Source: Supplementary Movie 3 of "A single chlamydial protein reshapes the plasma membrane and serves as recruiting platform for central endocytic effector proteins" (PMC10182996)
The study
The authors examine CPn0677, a protein that the bacterium Chlamydia pneumoniae secretes into human cells during entry, and test how it relates to membranes and to host proteins of endocytosis and actin assembly. Part of the work is cell-free, with purified proteins and synthetic giant unilamellar vesicles (GUVs).

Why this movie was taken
It belongs to the cell-free tests. GUVs containing phosphatidylserine (PS), labelled with Marina Blue and grown in sucrose solution, were incubated with G-actin-Atto647 (3 µM), rhodamine-labelled mini-WASP (3 µM; the BR_CRIB and VCA domains of N-WASP joined by a linker) and unlabelled Arp2/3 complex (100 nM). The movie's own description does not list CPn0677, but the main text cites this movie for adding it (FITC-labelled, 3 µM) to this mixture; when it was added relative to the first frame is not stated. Confocal images, 1 min apart, 16 frames. One magenta channel is visible; which label it shows is not stated (possibly G-actin-Atto647). No clock or scale bar is visible in the frames seen.

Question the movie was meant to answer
Do the distribution of the labelled protein and the appearance of the vesicles change over time, and if so, where and how?

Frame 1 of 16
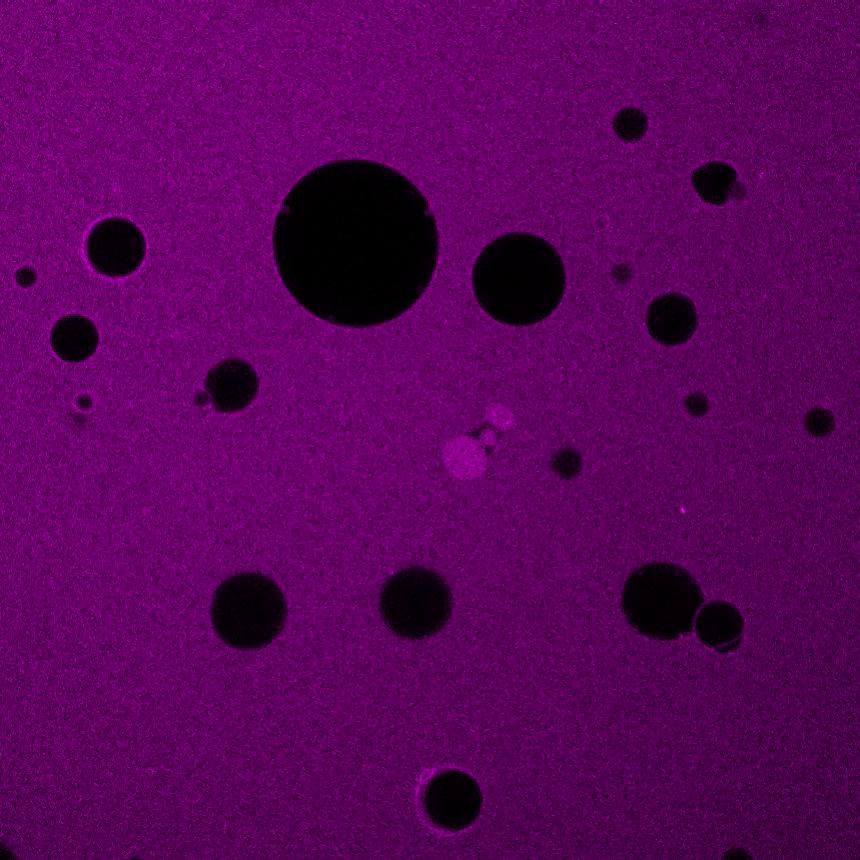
This is a minimal, cell-free version of the membrane-to-actin pathway that Chlamydia pneumoniae exploits during entry. The vesicles' PS gives the membrane a negatively charged surface like the inner leaflet of the host plasma membrane. Actin monomers nucleate slowly on their own; Arp2/3 overcomes this by starting branches on existing filaments, once the VCA region of N-WASP activates it and delivers actin. In N-WASP, the CRIB region restrains VCA until an activator, normally Cdc42, binds; CPn0677, also called SemD, can take Cdc42's place and also binds G-actin (PMC11344771). mini-WASP probably keeps the restraint. Because the paper's text and the movie's description disagree about whether CPn0677 is present, this may be the test of membrane-confined actin assembly or its control without the effector.

At this point most of the labelled protein is still dissolved: it fills the medium evenly, with no resolvable filaments or networks. It is probably actin, since the same signal appears in the paper's actin-plus-CPn0677 movie, whose mixture has no rhodamine-labelled protein. The dark lumens show that most membranes are sealed against it, and most vesicles remain round. A few vesicles already carry a faint rim, strongest on the far-left one and as a one-sided crescent on the lowest large one, so some protein has probably begun to gather at membranes, though the large vesicles lack a clear coat. One small cluster is about 40% brighter inside than the medium; its vesicles may have leaked and retained protein, but a single frame cannot establish that.

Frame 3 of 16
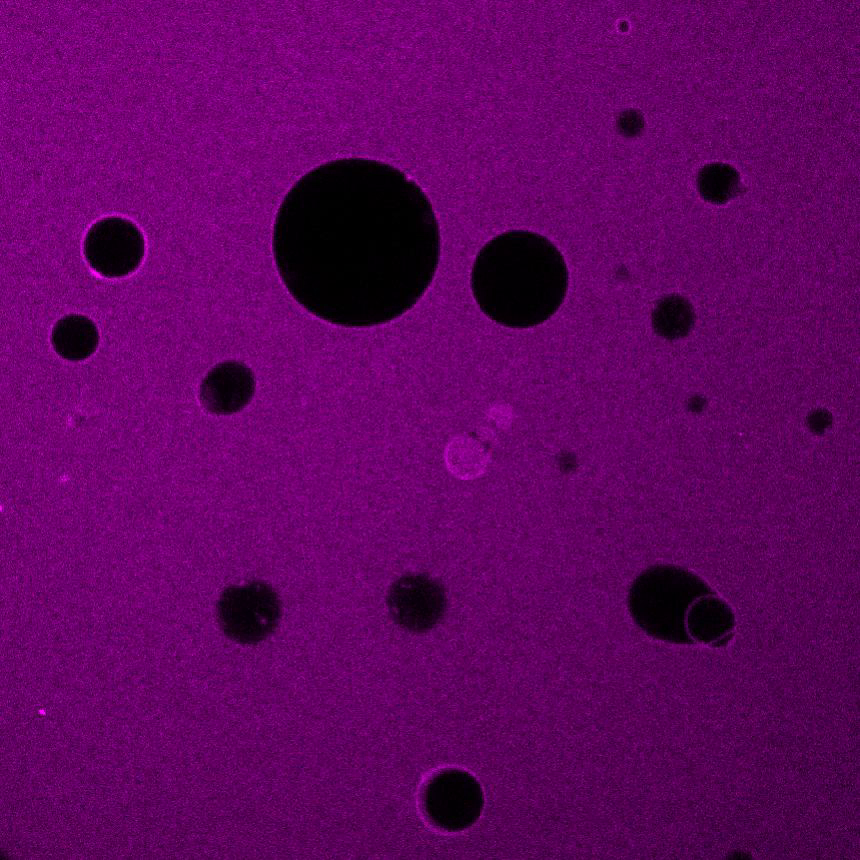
Labelled protein is beginning to concentrate at many membranes while most of the pool stays dissolved. The far-left vesicle's faint rim becomes more continuous, with a denser patch, and rises from about 27% to 46% above the medium. The largest vesicle of the leaky-looking cluster gains a rim around its still-bright lumen. If the label is actin, this patchiness would fit assembly from a few scattered nucleation sites, but bound monomer or mini-WASP could look the same. The two largest vesicles are only starting: their edges have crept from about 6% to 12–16% above the medium, too faint to call a coat, so membranes respond at different rates.

The touching pair has become more intimate: the larger vesicle is now egg-shaped and its lumen surrounds much of the smaller one, whose membrane stands out as a thin labelled ring. Adhesion with partial wrapping is likely, though overlap in depth could contribute. Smaller vesicles look shrunken while the largest do not, which suggests a focus shift rather than deflation; the puncta over two lower vesicles may therefore be membrane clusters near their caps.

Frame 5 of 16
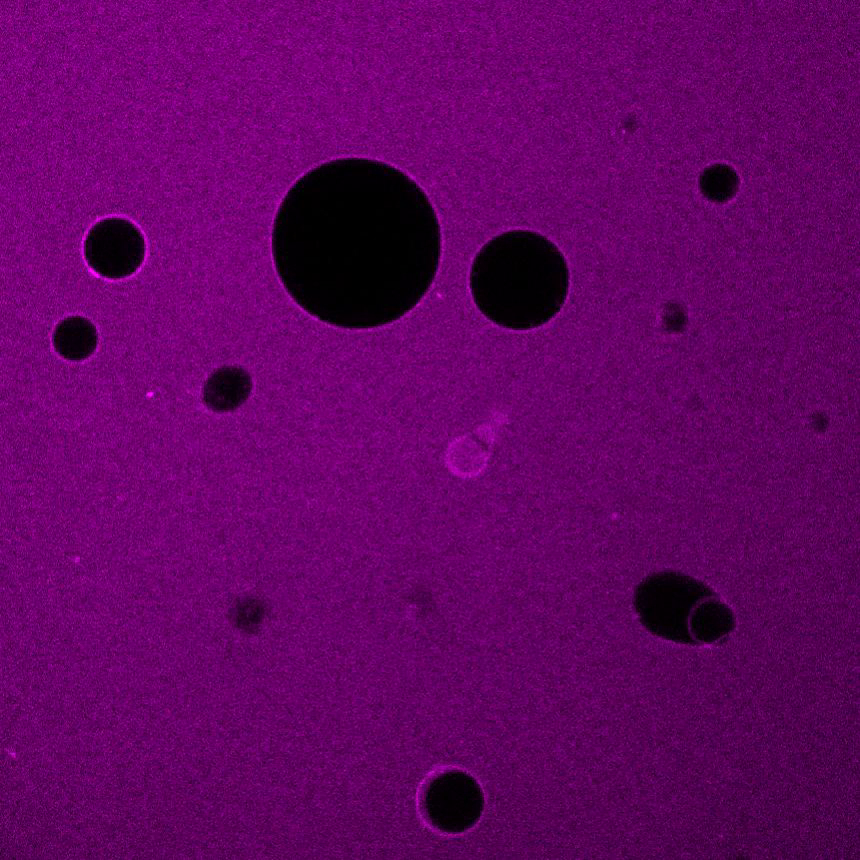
Membrane recruitment now clearly includes the largest vesicles: both carry a thin, nearly continuous rim about 22–24% above the medium, where two minutes ago it was barely visible. The rims strengthen by a similar step each minute rather than all at once, which suits protein steadily accumulating on PS across the whole surface, perhaps with actin starting to assemble on it, better than growth from one or two nucleation sites. The focal plane also moves in the last minute, so a sharper view of the membrane edge may contribute. The far-left vesicle keeps its rim and dense patch and is still gaining, to nearly 60% above the medium, and the lowest one keeps its one-sided crescent. The medium remains bright, so most protein is still soluble.

The two lower vesicles have nearly vanished while the largest cross-sections widen slightly. Sucrose-loaded vesicles usually settle, so the plane has probably risen past the small vesicles' caps toward the large ones' equators, supporting the focus explanation over vesicle loss. The leaky-looking cluster's changed outline may have the same cause.

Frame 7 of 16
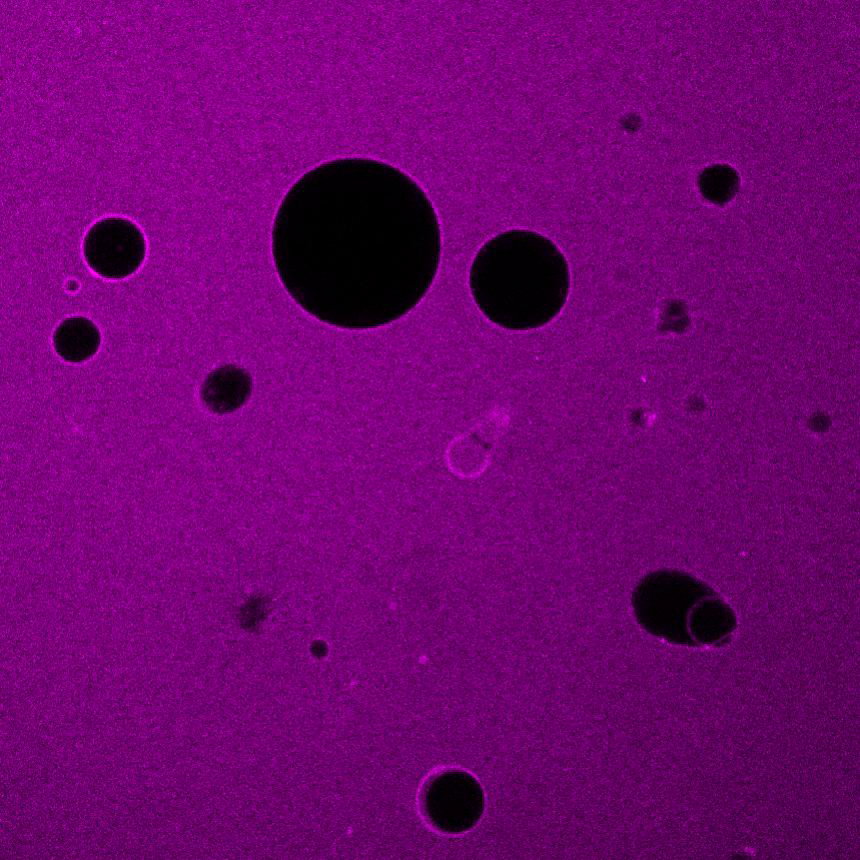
The PS membranes keep their protein coat, and the first sealed vesicle loses its round shape. The small vesicle just beyond the second-largest shows an indented, three-lobed outline; only its cap is in the plane, so a dent pressed into the top is likely but its depth is unknown. The two largest vesicles stay round with steady rims and nearly unchanged diameters, so focus alone is a weaker explanation for the coat. The far-left vesicle's rim is now nearly even all round, and its small neighbour shows a faint one, which fits binding spread over the whole surface. The medium has brightened by about 14%, so absolute rim brightness cannot measure recruitment, and most protein remains soluble. The cause is unknown; slow evaporation concentrating the solution is one possibility.

A vesicle with bright patches across a dark lumen comes into view near the leaky-looking cluster and is mostly gone a minute later, leaving a small dark spot beside a bright clump at the same place. It probably sank past the plane or collapsed there. Its patches could be protein clusters or actin on its cap.

The main cluster vesicle has a clearer rim around a lumen close to the medium's brightness. Its lumen did not lose signal in these two minutes; the medium caught up, so the match does not by itself show free exchange across the membrane.

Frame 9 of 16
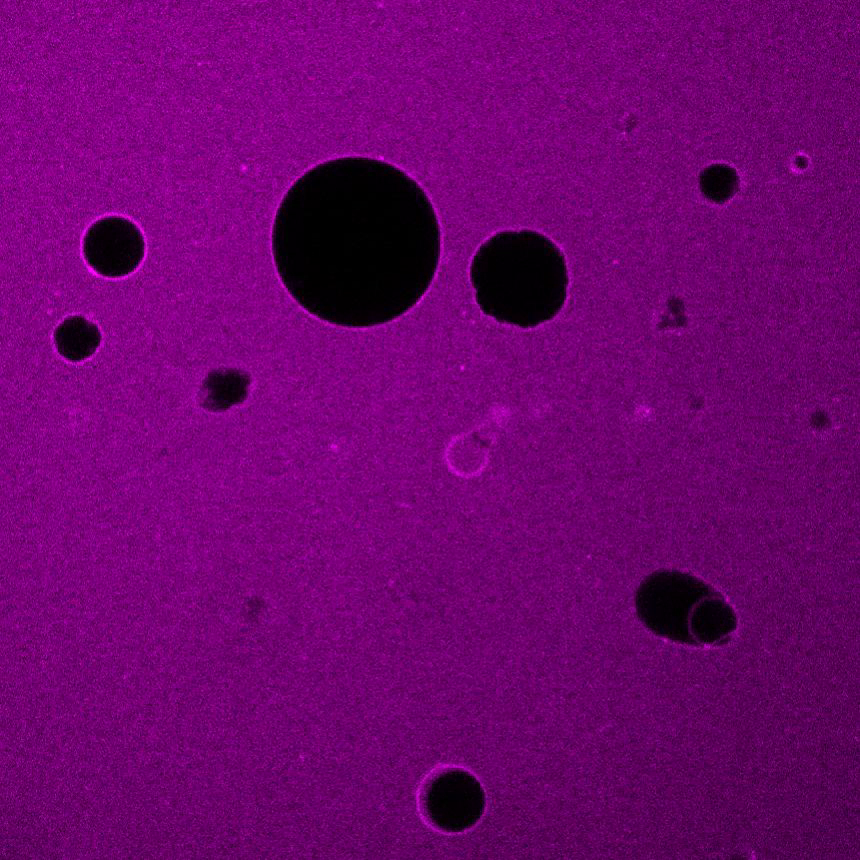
Bending now spreads to the larger sealed vesicles. The second-largest, round two minutes ago, is slightly rough a minute later and now has a scalloped edge with several shallow inward dents. The far-left vesicle's smaller neighbour is notched too, and the vesicle below it has become ragged. The second-largest loses about 4% of its cross-section while its outline keeps the same length, and the largest hardly changes size, so a focus shift does not explain the dents: the same membrane encloses less volume.

The rim on the largest strengthens modestly, to about 30% above the medium, and small bright specks in the medium become roughly twice as common, so protein is clustering both on and off membranes. If the label is actin, patches growing on the outer face could push inward. However, actin is not required for this kind of change: in the paper's Supplementary Movie 1, PS vesicles with CPn0677 alone also scallop. A protein coat that resists bending, on a vesicle losing water, is at least as likely. Either needs slack membrane, which may be why the largest vesicle and the far-left one stay smooth despite their rims.

Dents at separate points are compatible with an even coat: buckling or force can be local even where protein is uniform.

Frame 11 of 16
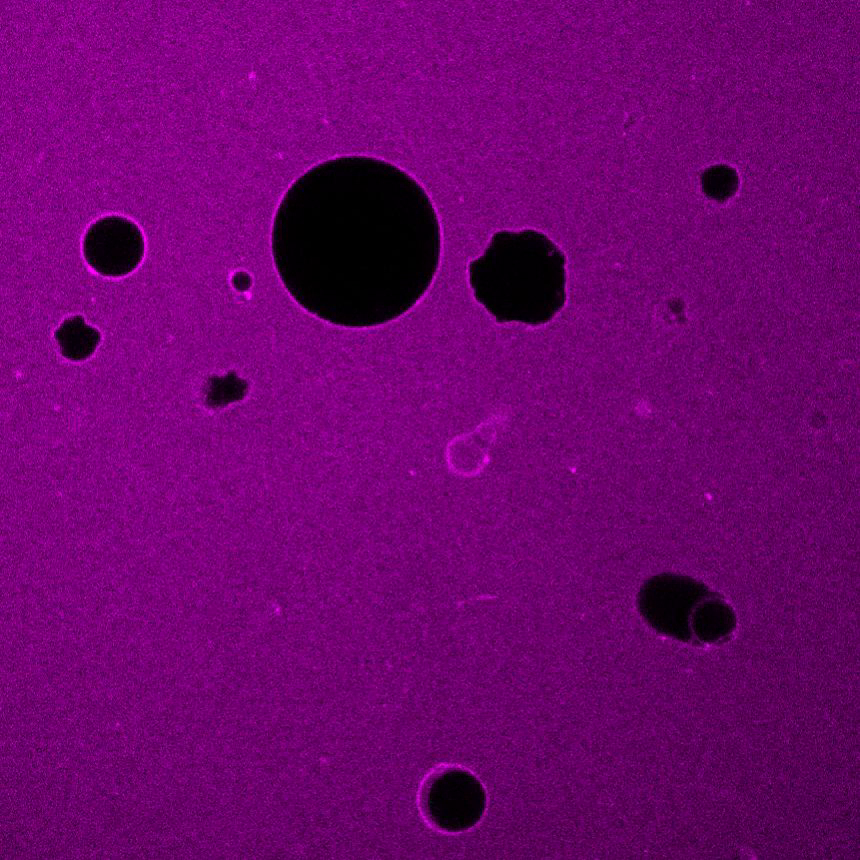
The bent membranes are being driven further from round, and the change is progressive, which argues against thermal flicker. On the second-largest vesicle the shallow scallops have deepened and broadened into dents separated by about seven outward cusps, and the far-left vesicle's neighbour has gone from one notch to a star. Its lower neighbour is star-like too. The second-largest has lost another 4% of its cross-section with no change in outline length, as expected if membrane area is fixed while water leaves. Faint spots just inside its edge are probably sections through deeper dents or inward tubes. Its lumen stays dark, so the membrane still holds.

The dents carry the same thin rim as the cusps, and the space just outside them is no more than a few percent brighter than elsewhere in the medium. No dense network fills the concavities, so actin patches pushing inward look less likely than a stiff coat buckling as the vesicle deflates.

The largest, far-left and lowest vesicles stay smooth with steady or slightly stronger rims, so a coat alone does not bend membrane. A short streak in the medium could be a filament bundle or a drifting aggregate.

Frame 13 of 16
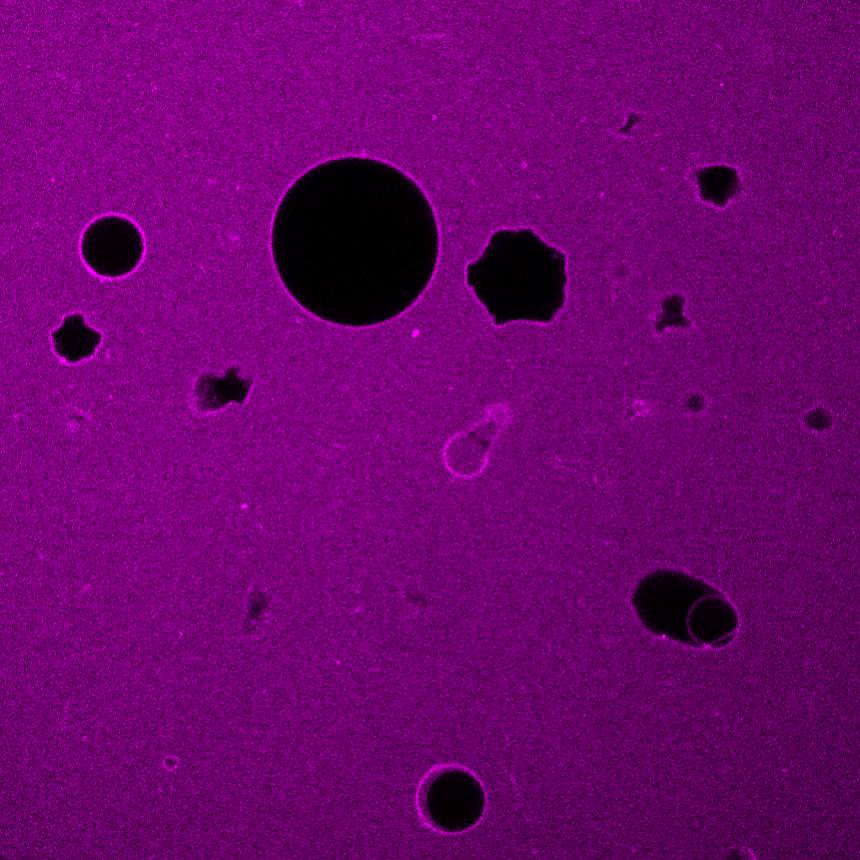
Deformation is both deepening and spreading to more sealed vesicles. The second-largest vesicle now has about seven broad, concave facets meeting at sharp cusps. The small vesicle at the upper right, nearly round a minute ago, is now angular with concave sides, and the egg-shaped one has become slightly pointed.

The second-largest vesicle's cusps stay at nearly the same angles while its sides sink, and its outline keeps its length as it loses cross-section, so the vesicle is probably losing water under a fixed area of membrane. Dimples that broaden between fixed corners fit a stiff coat buckling on a deflating vesicle. Actin growing on the outside could also push the sides in, but still no thick network fills the concavities. The largest, far-left and lowest vesicles remain round, perhaps because they have less spare membrane.

Several small dark vesicles reappear because the focal plane has dropped, which may exaggerate the newer shapes. They do not return as the round discs seen early on: the one beyond the second-largest is deeply three-lobed, so it changed shape while mostly out of view. Bright specks in the medium have become more numerous, and short streaks occur at a different place each minute; if they are actin filaments, some assembly is happening away from membranes.

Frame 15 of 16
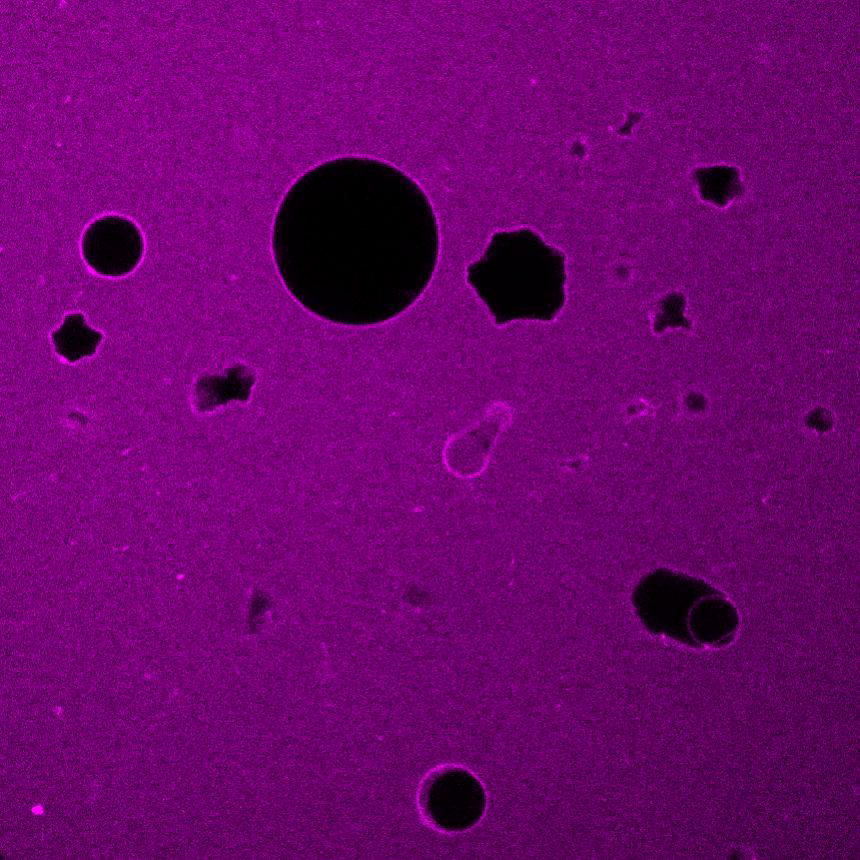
The deformed vesicles mostly keep their corners while their sides sink: the second-largest has the same cusps and about 4% less cross-section, and the far-left vesicle's neighbour has sharpened into a five-pointed star. A bare fluid membrane would round up or flicker, so persistent corners suggest a coat with solid-like stiffness. Plain charged vesicles deflated by evaporation stay spherical with inward tubes or go floppy (PMC6081385). The coat need not be actin: in the paper's movie of CPn0677 alone, PS vesicles also form facets with fixed cusps.

Shape loss is wider than the large vesicles suggest. With the plane back near its starting depth, the two lower vesicles, broad round discs at the start, return as small, irregular remnants, so they probably crumpled while out of view. The upper-right vesicle stays angular, with more concave sides. The egg-shaped vesicle has gained flatter sides and corners, while the ring of its smaller partner stays round and enclosed, so the wrapping is not just an effect of depth.

The leaky vesicle keeps a smooth pear outline with one of the brightest rims. Its lumen has fallen to about 10% below the medium, so the protein once concentrated inside has left it or bound the membrane. Its smoothness fits deflation driving the dents elsewhere, but only weakly. The largest, far-left and lowest vesicles remain round, and soluble protein is still abundant.

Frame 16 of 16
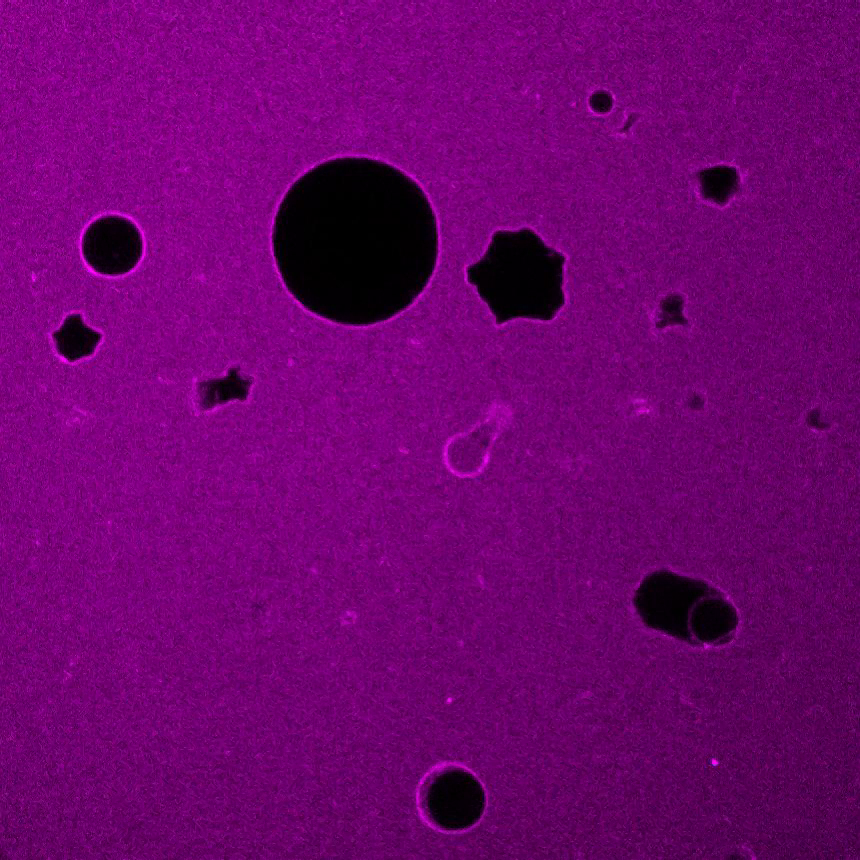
The second-largest vesicle is still being dented: its cusps stay put while its sides sink further, and its cross-section shrinks by another 2% with the outline length unchanged. The focal plane has risen slightly, which should widen it, so the loss is probably real and water is still leaving. The far-left vesicle's neighbour keeps its star with little further change. Fixed corners with sinking sides again suit a solid-like shell better than a fluctuating bare bilayer. The leaky vesicle's neck looks narrower and its far bulb blurred, so its smooth outline is weak support for deflation, although the focus shift could contribute: several small vesicles also fade. A small round vesicle, probably drifted in, shows that small size alone does not cause denting.

Over the movie, labelled protein gathers in thin rims, from 6% to about 35% above the medium on the largest vesicle, while specks accumulate in the medium. Some sealed vesicles buckle progressively, and the second-largest has lost about 16% of its peak cross-section; the largest, far-left and lowest stay round. Most protein remains soluble. Water loss under a thin, stiff coat is the most plausible cause. Actin may add to that coat, but the paper's CPn0677-only movie shows similar buckling without it. Without a matched control or a CPn0677 signal, this movie cannot assign the effect to either.

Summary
This cell-free system couples PS membranes to actin assembly: N-WASP's VCA region can activate Arp2/3, which branches new filaments from existing ones. CPn0677, if present, could recruit mini-WASP to the membrane and release it there. At 0 min, labelled protein, probably actin, is mostly dissolved; sealed vesicles exclude it and only a few carry faint rims. Rims then build gradually, and by 4 min the two largest vesicles have thin, nearly continuous ones. By 6 min a small vesicle is lobed, and from 7–8 min the second-largest and other small ones become rough and then dented. By 12 min the second-largest has about seven concave sides between fixed cusps, and smaller vesicles are angular or star-shaped. Its sides are still sinking at 15 min, while the largest, far-left and lowest vesicles stay round. Its outline keeps the same length as its cross-section falls by about 16%, so a thin, stiff coat buckling as vesicles lose water is the likeliest explanation. The paper's movie of CPn0677 alone shows similar facets, so actin is not required. Here protein stays abundant in the medium, where specks and short streaks multiply.

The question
Yes, both change. Labelled protein gathers modestly at vesicle edges: on the largest, the rim rises from 6% above the medium at 0 min to 24% at 4 min and about 35% from 10 min. This is not only focus, because late frames near the starting plane still show the stronger rim and it also rises while the plane is steady. Most protein remains soluble, and the medium itself brightens by about 20%, mainly by 6 min. Vesicle appearance changes clearly: the second-largest is round in frame 5, scalloped in frame 9, and faceted with persistent cusps in frames 13 and 16; smaller neighbours become stars, and the two lower vesicles return as shrunken, irregular remnants. The largest stays round throughout. How this happens is unresolved, because no dense network is seen at the dents. Without CPn0677's signal or a matched control, the movie cannot show that CPn0677 or actin causes either change.

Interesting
1. Cusps stay in place while the sides between them sink. This suggests a solid-like shell (moderately confident); its composition is a guess. CPn0677 alone gives similar shapes, whereas in the paper's full mixture with polymerization buffer (Supplementary Movie 4) the large vesicles stay mostly round despite brighter actin patches and many filaments. Matched runs with and without CPn0677, latrunculin, and controlled osmotic shrinkage would separate a CPn0677 coat, actin and deflation.

2. Rimmed vesicles respond differently: some buckle while the largest and far-left ones stay round. Size alone does not explain it, since a small round vesicle appears at 15 min, though its history is unknown. Across the paper's four movies, marked buckling occurs in the two whose medium brightens most, so evaporation may supply the deflation (low confidence; gain or focus could also brighten it). Measuring osmolarity, micropipette tension, and per-vesicle Marina Blue and actin intensities would test this.

3. The lowest vesicle keeps a one-sided crescent throughout, with an outer rim set off from its dark lumen. It could be a lopsided actin coat, or a sealed vesicle nested in a leaky one (low confidence in either). Marina Blue z-stacks would reveal a second membrane; photobleaching would show whether the crescent's protein exchanges freely.

